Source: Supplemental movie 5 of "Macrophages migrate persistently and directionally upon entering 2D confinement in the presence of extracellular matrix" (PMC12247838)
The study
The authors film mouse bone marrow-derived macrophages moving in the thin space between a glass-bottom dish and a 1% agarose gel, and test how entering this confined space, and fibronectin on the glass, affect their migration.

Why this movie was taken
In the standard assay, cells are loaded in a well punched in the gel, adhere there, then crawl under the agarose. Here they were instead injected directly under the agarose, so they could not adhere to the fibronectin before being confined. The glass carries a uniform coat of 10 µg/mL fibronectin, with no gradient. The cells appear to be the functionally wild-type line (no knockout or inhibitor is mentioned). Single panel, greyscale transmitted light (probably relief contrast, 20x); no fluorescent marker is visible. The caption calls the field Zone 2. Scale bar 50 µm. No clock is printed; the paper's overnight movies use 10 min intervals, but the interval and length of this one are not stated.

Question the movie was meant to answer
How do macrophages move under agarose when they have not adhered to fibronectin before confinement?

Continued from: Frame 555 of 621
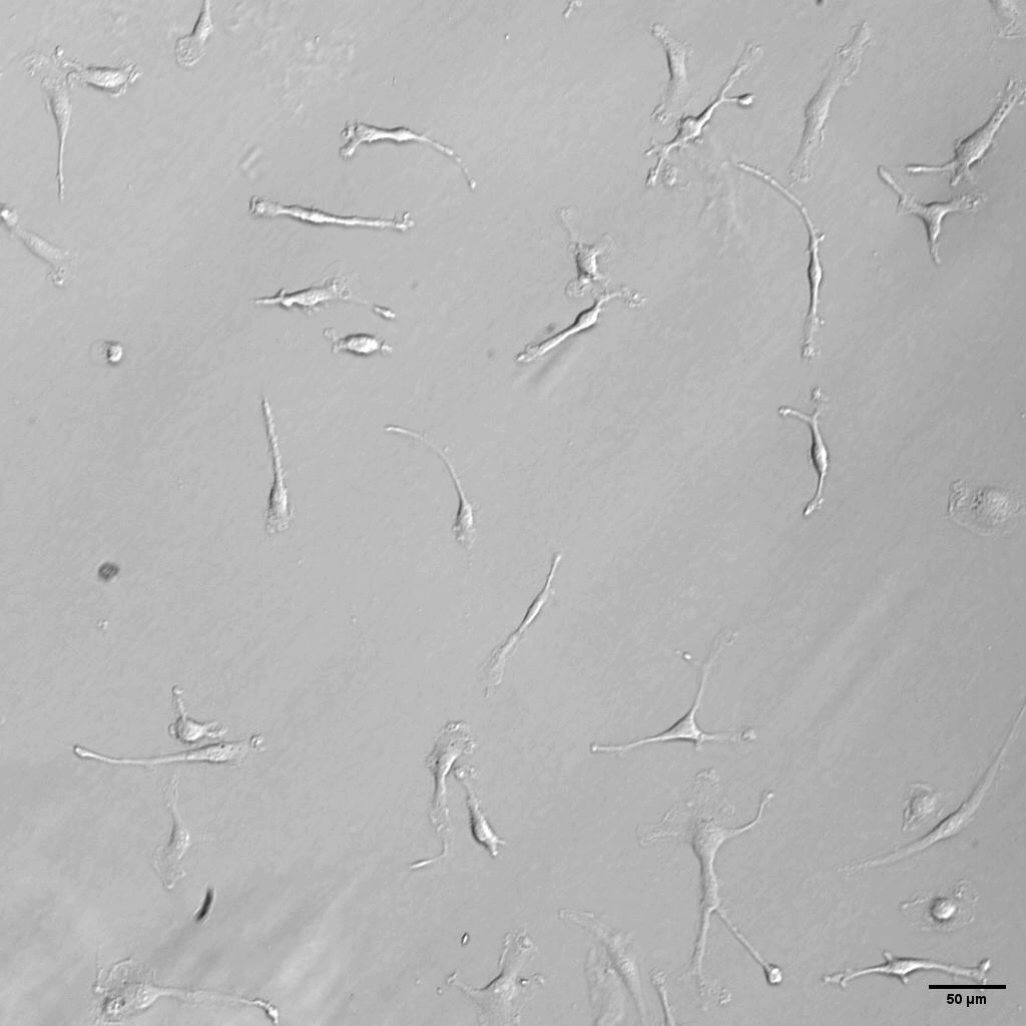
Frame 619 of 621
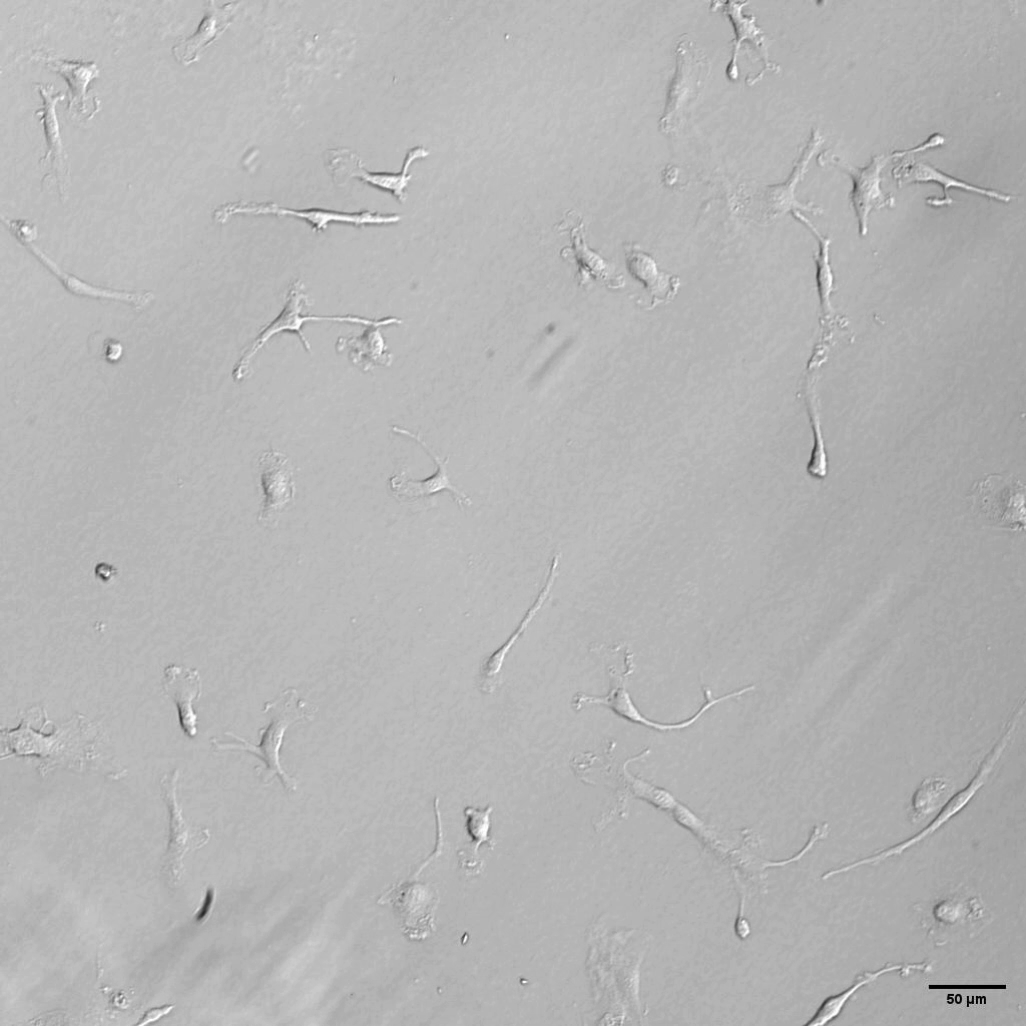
The macrophages are still remodelling polarity as the movie nears its end, and losing a tail does not guarantee travel. The long-tailed cell at the upper right draws in both processes and carries its body about 40 µm back toward its tail tip, which another cell has crawled up to; it then rebuilds a lamella and heads back the way it came. Its bipolar neighbour retracts the facing arm, then quickly extends it again until the two ends nearly meet. Left of mid-field, a tailed cell withdraws its rear yet simply spreads in place, so freed membrane probably went into unpolarised lamella.

Elsewhere, a lower-middle cell moves roughly 100 µm toward its former tail end, growing a broad front there. A curved tail left of mid-field stays anchored while its body sprouts a side lamella.

At the lower-left edge, a macrophage that has reached the collapsed cell spreads over it, then leaves. The remains are shifted by roughly 10 µm but still lie outside it, so the visit did not end in visible engulfment, although uptake of small pieces could not be seen here.

Overall, prior adhesion is not required for migration here, but this movie alone cannot show whether it alters speed or persistence.

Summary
Confined macrophages migrate in a cycle: a lamella protrudes, the body follows, and the rear anchors, stretches and releases. Actin assembly probably drives protrusion and myosin II retraction, though neither is labelled. The interval is unstated. The file holds about 145 distinct images, each repeated about four times; at the 10 min spacing of the paper's overnight movies that would be about 24 h, and the longest run (about 170 µm in frames 79–157) would average near 1 µm/min.

At frame 1 most cells are already spread, polarised or branched, so their first attachment was missed. By frame 157 several have run persistently, some 140–170 µm, in different directions, and one has reversed a 110 µm run; compact neighbours ruffle in place. From frames 157 to 319 protrusions compete. Some cells move into an arm or turn an old front into a tail, and one stalls with five arms at frame 319. By frame 477 that cell has dropped most arms and travelled with a bent tail; elsewhere, bodies advance from nearly fixed tail tips, and one slides back toward its tail before advancing again. From frames 477 to 619 some bodies return along their tails, others keep travelling, and many still branch. Motility in the field does not visibly stop. A small round cell at left stays inert, and a cell at the lower-left edge collapses near frame 187 and never recovers.

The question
The movie answers this partly. Macrophages injected under the gel spread, polarise and migrate with broad lamellae and long, slowly released rears, so adhesion before confinement is not required. Frames 1–157 show persistent runs and one reversal, frames 237–319 protrusion switching and reversal, and frames 397–619 anchored tails and continued travel. Headings vary, as expected without a gradient.

The cells can still bind fibronectin after injection, so this is not adhesion-free migration; the anchored tails look adhesive, but friction could contribute. The first contact with the coat was not filmed. The paper's companion movies of cells migrating on the same uniform coat (movies 3 and 4) show similar lamella-and-tail shapes, so those shapes are not special to injected cells. Those cells come from a crowded edge, however, and without reliable tracking the comparison cannot show whether adhesion history changes speed or persistence.

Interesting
1. One cell's tail keeps a sharp bend while its body travels (frame 477). The corner lies where a side arm had branched; after the stretch beyond it withdraws, the remaining arm ends close to the same spot until about frame 547. Adhesions may hold points along the tail, not just its tip. I am confident of the bend and the lasting hold, less of the cause. Image paxillin and F-actin, then block integrins or vary fibronectin.

2. The five-armed cell nearly stalls (frame 319), travels after losing arms (397–477), then slows again with four or five arms (about 503–533). Balanced protrusions may share limited actin or raise membrane tension, which limits secondary fronts in neutrophils [PMC4900667], until one wins. I am moderately sure of the link, but both episodes come from one cell. Track arm number against speed across many cells, and inhibit Arp2/3 or ROCK locally.

3. A large lower-right cell leaves a small tip on a thin fibre that holds for a while (about frames 285–307), slides, and is reeled back about 80 µm to the arm by frame 349. Migrasomes grow on retraction fibres and are released when the fibres break [PMC5674152]; here the tip was recovered rather than left behind. The recovery is clear; whether it carried vesicles is a guess. Label membrane, TSPAN4 and integrin, and ask what decides between release and recovery.

4. A macrophage spreads over the collapsed cell at the lower-left edge (about frames 551–577) and leaves it shifted but not visibly engulfed. It may have probed or nibbled a corpse too firmly stuck, or lacking an eat-me signal. The visit is clear, the death of the collapsed cell probable. Add annexin V and a membrane dye.

